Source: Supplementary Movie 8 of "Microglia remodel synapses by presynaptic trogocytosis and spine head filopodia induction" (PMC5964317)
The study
The authors examine how microglia, the motile resident immune cells of the brain, interact with synapses in the developing mouse hippocampus, using fixed tissue, 3D electron microscopy and live light sheet imaging of organotypic hippocampal slice cultures.

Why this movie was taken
It belongs to the live imaging of microglia and the postsynaptic side of synapses. Slices come from Thy1::EGFP; Cx3cr1::CreER; RC::LSL-tdTomato mice, cut at postnatal day 4 and imaged after 10-19 days in culture, in CA1 stratum radiatum. Green is cytoplasmic EGFP in sparse excitatory neurons, showing dendritic shaft and spines; red, where present, is cytoplasmic tdTomato in microglia. The first and last frames show only green. Single panel, 32 frames. Two-colour sessions were taken at one frame per 45-60 s; the exact interval of this clip is not stated. No clock or scale bar is visible in the frames seen.

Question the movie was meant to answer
How do dendritic spines and microglia processes behave over time when they are near each other, and is there any relation between the two?

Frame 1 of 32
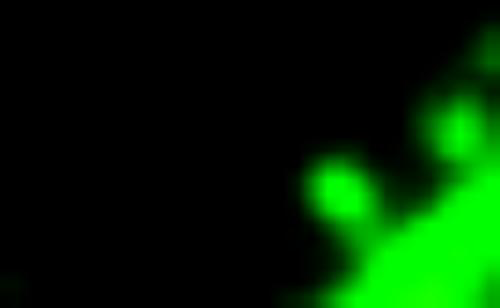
A CA1 excitatory neuron holds out dendritic spines into stratum radiatum, each a small compartment that usually receives one glutamatergic synapse. EGFP fills the cytoplasm, so it reports where the neuron's volume lies: a thick shaft, one spine with a rounded head on a thinner, dimmer neck, a second spine farther along the same shaft, and a faint third protrusion beyond it. The bulbous head suggests a mushroom-like spine, though EGFP shows neither the postsynaptic density nor the unlabelled axon terminal that probably contacts it.

Spine shape rests on actin, which in other work remodels heads and extends or retracts filopodia within minutes, especially in young tissue like this. Microglia share this neuropil and sweep it with motile, actin-driven processes; they have been proposed to prune synapses by engulfing them, to nibble parts of them, or to induce new protrusions by contact. The experiment asks whether a spine changes when a process comes near: withdraws, loses material, stretches or stays indifferent.

At present no tdTomato-labelled process is shown, so the space around the head looks empty but is really packed with unlabelled axons and glia. This frame therefore gives the spine's starting shape, with the head still joined to its dendrite, but says nothing yet about its stability.

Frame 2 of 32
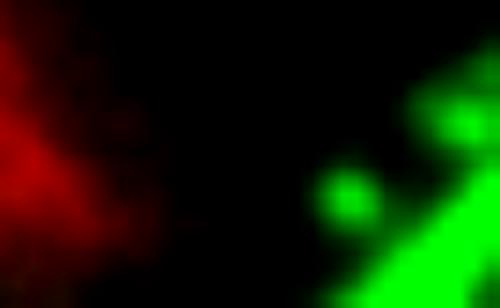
A tdTomato-filled microglial process now lies in the neuropil across from the spine, tapering toward the dendrite but ending well short of the spine head. No process was visible there in the first frame, so it either extended into this territory or, more likely for so thick a branch, moved into the imaged plane from just above or below. Either way its sudden appearance is weak evidence of a directed arrival. The thick, brighter part is probably a main branch. The faint haze ahead of it could be thin, actin-driven protrusions carrying little cytoplasm, or simply out-of-focus signal.

The spine keeps its rounded head, but its neck is now so dim that the head looks almost separate from the shaft. A thin neck holds very little EGFP, so this more likely reflects narrowing, tilting or a slight focus change than a severed spine. The second spine also looks broader and blurrier, which favours a shared imaging contribution. With a clear gap between the two cells, nothing here can be put down to microglial contact; this is the pre-contact baseline.

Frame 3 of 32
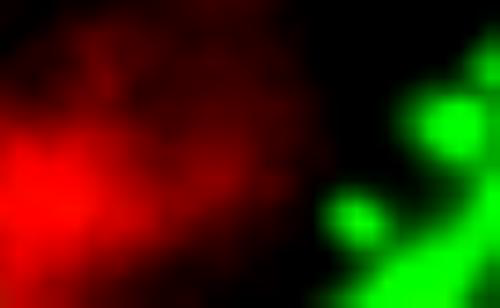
The microglial cell pushes cytoplasm toward the dendrite, narrowing the gap to the spine. The tdTomato-filled branch is thicker and brighter, and a broad, dim front with a denser knot inside it now reaches most of the way to the spine head. This internal structure suggests that at least some of the haze noted earlier is real protrusion, probably thin sheets or fine fingers driven by actin assembly at the leading edge. Because the main branch brightened too, part of the advance could be the process moving into the imaged plane.

The spine head now sits closer to its shaft and looks slightly elongated, with its base nearly merging with the dendrite, which argues further against severing. This could be neck shortening or a tilt. The neighbouring spine and the third protrusion also look brighter and better defined, so focus probably contributes. A dark gap still separates the two cells, so no contact is resolved, and the spine's shift cannot be attributed to touch.

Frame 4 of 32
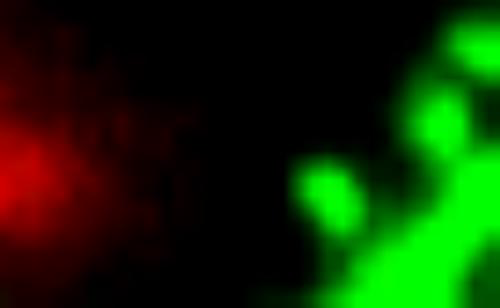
The microglial cell has pulled back, so the advance seen a frame ago was a brief probe rather than a committed approach. The broad front and its denser knot are gone, and the remaining tdTomato-filled branch is shorter and dimmer, with only faint wisps ahead of it. Actin disassembly and myosin-driven retraction could withdraw a thin protrusion this quickly, although the dimming of the main branch means part of it may have left the imaged plane.

The spine meanwhile stands farther from its shaft, its head larger and elongated toward the neuropil on the microglial side. Faint EGFP still bridges it to the dendrite, so the apparent shortening last frame was reversible or a tilt. The neighbouring spines shifted the same way and look sharper, so tissue drift and focus explain some of this, but the first head moved somewhat more, suggesting modest real extension. With the gap now wider and no contact resolved, the stretch cannot be credited to microglial pulling; spontaneous actin remodelling is enough.

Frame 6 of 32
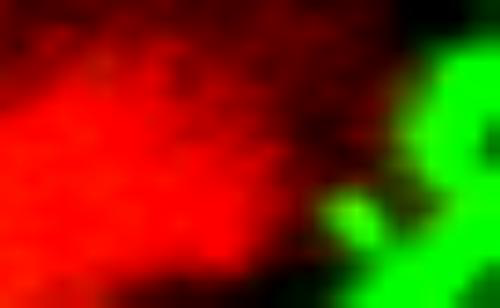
The microglial cell now brings a thick, cytoplasm-rich process up to the dendrite, making first apparent contact with the spine. A faint, broad front spread toward the neuron first, then within a single frame interval a mass of tdTomato filled most of the gap. Weak signal reaches the spine head and the space between it and its neighbour, with slight overlap on the head; blur at this scale cannot distinguish membrane touch from near apposition. Actin-driven extension followed by cytoplasmic filling could do this, but so sudden a brightening probably also means a thick branch entered the plane, so the earlier "pulled back" may have been partly loss from view.

The spine head became smaller and moved back toward its shaft before the bright front arrived, so contact did not trigger that change. It remains beside the shaft, with no sign of engulfment. The neighbouring spines dimmed, then brightened and merged, pointing to focus or tissue movement as well.

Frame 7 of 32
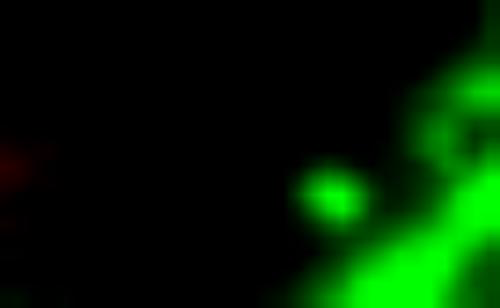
The microglial process that lay against the dendrite drops out of view within one frame interval, leaving only a trace of tdTomato at the far side of the neuropil. The apparent contact was therefore brief, or at least not continuously visible. Rapid actin disassembly and actomyosin retraction could clear a fine tip this fast, but emptying such a thick branch so completely is hard to explain without it also swinging or drifting out of the imaged plane.

The spine survives the encounter. Its head is rounder, slightly smaller and dimmer, and stands farther from the shaft, displaced toward where the microglia had been, with only dim EGFP where the neck should be. The shaft moved the same way but by less, so drift accounts for only part of the shift. A departing process that had adhered to the head could have stretched the neck, but the spine stood out similarly in frame 4 without resolved contact, so spontaneous remodelling or tilt remains as likely. The neighbouring spines dimmed, again implicating focus. The intact head argues against whole-spine engulfment; with the process out of view, loss of a small fragment cannot be judged.

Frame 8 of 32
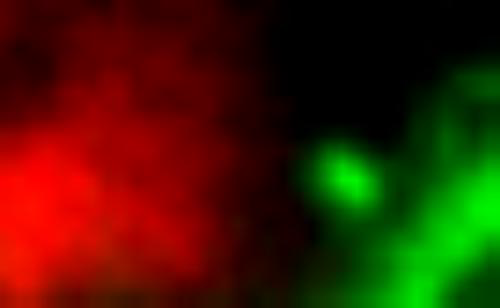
The microglial cell is back within one frame interval, with a thick, tdTomato-rich mass on the far side of the neuropil and a broad, dimmer front spreading toward the spine. The front fades out just short of the head, so this is a renewed approach without resolved contact. Fine protrusions can extend this fast by actin assembly, but rebuilding so much cytoplasm in one interval is unlikely. A thick branch probably moved back into the imaged plane, which means the disappearance a frame ago was probably largely loss from view.

The spine persists. Its head is longer, more oval and softer, with a dimmer core but about the same total EGFP, so it has blurred or tilted rather than lost cytoplasm. The shaft shifts and dims too, and the neighbouring spines fade, so drift or focus explains most of this. The head still stands clear of the shaft with no process touching it, which weakens the idea that microglial pulling holds it out. The very faint EGFP-channel signal within the microglial territory is strongest where tdTomato is strongest; channel bleed-through or blurred neurite signal explains it better than ingested material.

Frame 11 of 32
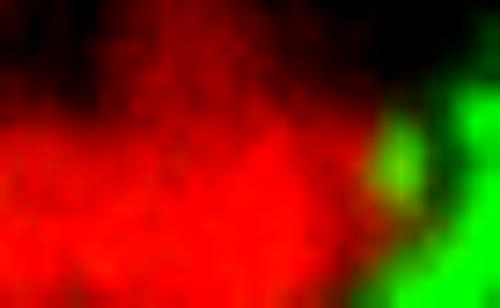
The microglial cell presses its renewed approach into the most extensive apparent contact so far. It first reaches toward the dendrite beside the spine's base, where faint tdTomato meets EGFP, then largely holds back from the head. Within the last interval its thick process fills the gap, and tdTomato overlaps the head and the neck region. Actin-driven protrusions probably led and cytoplasm followed, although a branch entering the plane could again add to the sudden filling. The overlap fits touching or partial wrapping, but a process lying just above or below would look the same.

The spine head enlarged and brightened before this broad contact, then became narrower and dimmer in EGFP while the shaft stayed bright. It could be deformed, tilted or losing some cytoplasm to the shaft, but one frame cannot show that material was removed. Its shift toward the neuron is shared by the shaft and neighbouring spine, so tissue drift explains most of it. The head remains distinct, with no engulfment resolved.

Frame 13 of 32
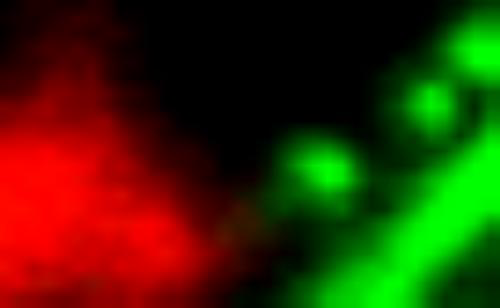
The microglial cell withdraws from the spine, ending the broad apparent contact while a thin link may persist. Most of its tdTomato-filled process clears the head within one frame interval and then recedes further, leaving a dim tip between the two cells. Actin disassembly and actomyosin contraction could drive this, although the dendrite's shift toward the microglia shows that tissue or focal plane moved too.

The spine survives: its head is first large, round and bright, then smaller, with dim EGFP trailing from its microglial side toward a faint patch where both labels overlap. This recovery makes the cytoplasmic loss I considered in frame 11 unlikely; tilt, focus or transient deformation fits better. The trailing signal could be an early filopodium growing from the head by actin assembly, or membrane drawn out by an adherent process. Head-to-shaft distance barely changes between the last two frames, so the whole spine is not visibly being pulled. Blur could also produce this faint bridge; its persistence will be the test.

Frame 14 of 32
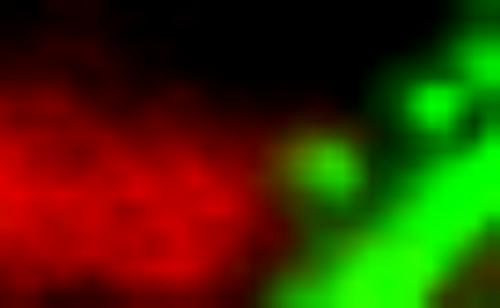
The microglial cell reverses its withdrawal and spreads back to the spine, so the process is repeatedly sampling this site rather than leaving. Its tdTomato-filled front advances while the thick region behind it dims. This fits cytoplasm flowing forward into an actin-driven protrusion, though a change in focal plane could also redistribute the signal. Faint tdTomato overlaps the microglia-facing side of the head, a renewed apparent contact. Weak signal also tints the shaft and the neuropil beyond it, so some of the overlap may be out-of-focus microglial process or haze.

The spine barely responds: its head stays in place, slightly more compact, with dim EGFP still leading toward the shaft. The faint trailing bridge has not persisted as a distinct structure. That weakens my early-filopodium idea and favours blur or a very short-lived protrusion, although the microglial front now covers part of that space. Neither pulling toward the microglia nor engulfment is visible.

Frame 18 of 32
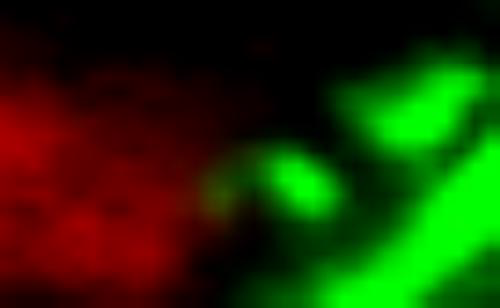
The spine now extends a thin filopodium from its head toward the microglial cell. The microglial process first spreads over the head, with tdTomato overlapping it more strongly than before, then draws back. As it clears, in frame 16, a curved EGFP extension leaves the microglia-facing side of the head and ends in a small patch inside the tdTomato edge. Patch and link persist through the last three frames, even as the microglial signal fluctuates and dims. It points in a different direction from the faint trace of frames 12-13, which had faded by frame 14, so this is probably a new protrusion.

Actin assembly in the head could push it out, perhaps prompted by contact: in developing cortex, dendritic filopodia follow microglial contact with a median delay of 3 min [PMC5007295]. Alternatively, microglial adhesion could draw membrane out. The head stays beside its shaft, now narrower and elongated, so the extension involves its tip rather than the whole spine being pulled. The overlapping patch fits a filopodial tip touching the microglia better than ingested material, because dim EGFP still joins it to the head. The neighbouring spine also gains a tapered edge, after only faint tdTomato reached its border in frame 17, so spontaneous remodelling or focus change remains possible.

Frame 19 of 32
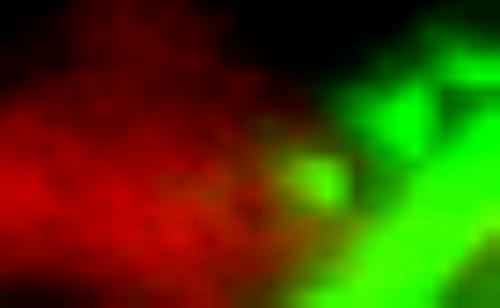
The microglial cell surges back within one frame interval, covering the filopodium's territory, the spine head and the gap to the dendrite. tdTomato now overlaps the head and reaches the shaft beneath it, the broadest apparent contact yet. Actin-driven spreading could carry the front this far, but faint tdTomato also tints the shaft and the neuropil beyond it, so some of this is probably a thick process entering the plane or out-of-focus signal.

The filopodium is no longer distinct. Only weak EGFP traces remain on the microglial side of the head, one of them inside the microglial territory. Since tdTomato would not hide EGFP, the extension has probably retracted, thinned or left the plane; the isolated trace is too faint to call a severed or ingested tip. The head is rounder, with a dimmer core but no loss of overall EGFP, so it looks blurred or tilted rather than shrunken. It sits closer to the shaft, opposite to a pull toward the microglia. The neighbouring spine and shaft changed too, so tissue movement or focus contributes. The head remains distinct, so whole-spine engulfment is still unsupported.

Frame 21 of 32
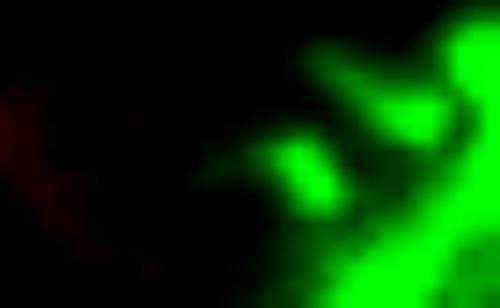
The spine keeps a thin protrusion on its microglia-facing side after the microglial cell has withdrawn. The tdTomato-filled front first clears the shaft and most of the head, leaving a weak overlap just beyond the head's tip. Within the next interval almost all tdTomato disappears, too abruptly for retraction alone, so the thick branch has probably also left the plane.

The head, rounded as the front drew back, is now elongated, and a faint EGFP taper extends from it into neuropil with no visible tdTomato. The protrusion therefore does not seem to need a microglial grip at this moment, which favours its own actin support, although membrane drawn out earlier could relax slowly and a very thin microglial tip could go undetected. The retraction I suggested in frame 19 may have been only loss of focus.

The neighbouring spine sends out a longer, parallel taper without resolved contact, so spontaneous remodelling or shared tissue movement remains a strong alternative to contact-induced growth. The persistent head again argues against engulfment.

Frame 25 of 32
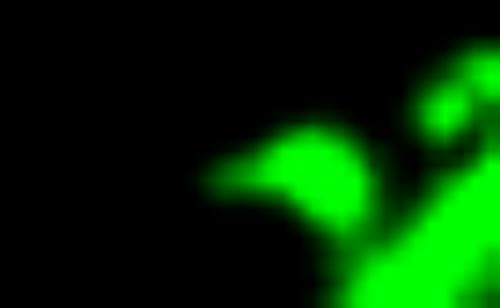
The spine extends its filopodium to its longest reach so far, then draws much of it back. Within one interval, a bent EGFP extension stretches about one and a half times the head's own length toward the microglial territory while tdTomato is almost absent. Actin polymerisation within the filopodium probably drives this, although a previously hidden length may have tilted into focus.

The microglial cell then returns with a broad, dim front that meets or nearly meets the filopodium's tip. The filopodium is already shorter, and it thins and straightens rather than being drawn farther out, so this encounter shows no pull. It ends as a stubby taper on a larger, brighter head, perhaps because retraction returned cytoplasm. By then the microglial front is out of view again, as it was when the filopodium was longest.

The neighbouring spine lost its taper as this filopodium lengthened, which weakens the shared-movement explanation considered in frame 21. Earlier contact could still have prompted growth, but continued microglial attachment looks unnecessary.

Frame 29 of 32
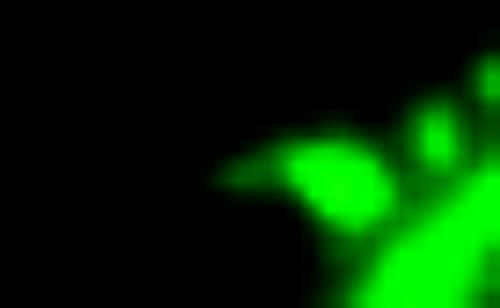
The spine keeps remodelling its tip without any visible microglial process touching it. The filopodium shrinks to a blunt stub, stays short, then reappears in the last interval as a thin, dim taper about as long as at the start, still well short of its earlier maximum. Actin turnover at the tip could drive this cycle, though so faint a taper may also have tilted back into focus. The head stays large and bright, with no progressive loss of cytoplasm, and settles slightly nearer the shaft.

A faint tdTomato wisp appears briefly at the far side of the neuropil, far from the spine, so the microglial cell has withdrawn or lies mostly out of plane. The regrowth therefore does not seem to need continued contact, although an earlier touch could have primed it. In slice cultures spine heads also grow such protrusions toward glutamate sources [PMC4840984], which would need no microglia. The neighbouring spine dims and recovers twice, which looks like focus fluctuation rather than real volume change.

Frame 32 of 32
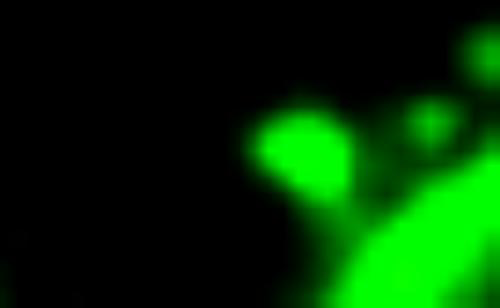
The spine withdraws its filopodium and ends as a rounded head on a visible neck. The taper persists at first, then shortens and dims, and is gone by the last frame as the head becomes rounder. Actin disassembly at the tip would fit. Return of its cytoplasm is harder to argue: the head first becomes much smaller while the taper is still present, then recovers only part of its earlier size, so tilt or focus probably contributes, as the neighbouring spine also dims and only partly recovers.

The head also stands farther from the shaft without visible microglial pull, reversing its earlier approach. EGFP clearly bridges head and dendrite, which confirms that the dim necks seen before were not severing.

No tdTomato-filled process appears in any of these frames, so the microglial cell has probably withdrawn or left the imaged plane; a fine tip could still be missed. Overall, the spine survived repeated apparent contacts without resolved engulfment, and its filopodium was transient. Its first appearance around contact fits microglia-induced growth, but the later cycling, and the neighbour's taper that followed at most faint tdTomato at its edge, mean this one spine cannot establish cause; loss of tiny fragments remains untested.

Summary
A dendritic spine is a small, actin-supported postsynaptic compartment. Microglia probe the surrounding neuropil with motile, actin-driven processes. At the two-colour rate of 45-60 s per frame, which is not confirmed for this clip, the movie would span about 23-31 min.

The spine starts with a rounded head on a neck (frame 1). A microglial process nears it (frames 2-3), then reaches apparent contact at frame 6 and repeatedly afterwards (frames 11, 14-17, 19). Between contacts it recedes, although tdTomato can vanish almost completely and return within one or two frames (frames 6-8), so many of these swings are probably movement through the plane. From frame 21 it is nearly absent, apart from wisps in frames 23-24 and 27. A faint EGFP trace beside the spine in frames 12-13 fades. A distinct filopodium leaves the head at frame 16, its tip inside the tdTomato edge. It is indistinct at frame 19, visible again at frame 20, longest at frame 22, much shorter by frame 25, a stub until it regrows weakly at frame 29, and gone at frame 32. The head persists throughout and ends larger and farther from the shaft than at the start. No engulfment is resolved.

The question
The movie answers partly. Both partners are dynamic: the microglial process makes repeated, brief apparent contacts (frames 6, 11, 14-17, 19), while the spine changes head shape and extends a transient filopodium. That filopodium appears within two frames of tdTomato returning over the head and points toward the microglia (frames 14-18), so a relation is plausible, and contact-induced growth is my preferred reading. It agrees with developing cortex, where dendritic filopodia follow microglial contact with a median delay of 3 min [PMC5007295]. It is not demonstrated here. Earlier contacts at frames 6 and 11 produced no lasting filopodium, the longest extension came with almost no tdTomato visible (frame 22), and a neighbouring spine made a taper after at most faint tdTomato at its edge (frames 17-21). Spine heads in slices also grow protrusions toward glutamate sources, although without stimulation these are rare [PMC4840984]. Frames 1 and 32 show that the spine survived, which argues against whole-spine removal. Blur and focus changes prevent proof of membrane touch or loss of small fragments.

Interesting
First, the filopodium reached its greatest length and later regrew with little microglial signal nearby (frames 21-29). Contact might prime actin assembly that then runs independently. Its lifetime of roughly 15 frames, about 11-16 min at the usual rate, is close to the 16 min average for spine-head protrusions in hippocampal slices [PMC4840984]. Confidence is low to moderate, because thin microglial tips could be missed. Tests: membrane-labelled microglia, a spine actin reporter, and filopodium rates with microglia depleted.

Second, the spine head is largest after the filopodium shortens (frames 25-28) and ends larger and displaced outward while the shaft lies almost where it began (frames 1 and 32). The neighbour is dimmer at the end, so a general brightening does not explain this. Filopodial retraction may have returned material to the head, but the head also shrank and recovered between frames 29 and 32, so focus or tilt affects its apparent size. Confidence is moderate for displacement and low for growth. Tests: volumetric EGFP normalised to the shaft, with labelled axons and a postsynaptic density marker.

Third, tdTomato overlapped the same spine several times (frames 6, 11, 14-17, 19). In adult hippocampal slices contacts lasted about 1.5 min and only 4 of 390 were repeat visits to a spine [PMC5015055], so this would be unusual if each overlap were a separate visit. It could reflect local attraction, perhaps to synaptic activity, one process lingering nearby, or a branch drifting through the plane. Confidence is low. Tests: volumetric imaging of the gap, compare revisit rates with randomised positions, and silence or stimulate single spines.

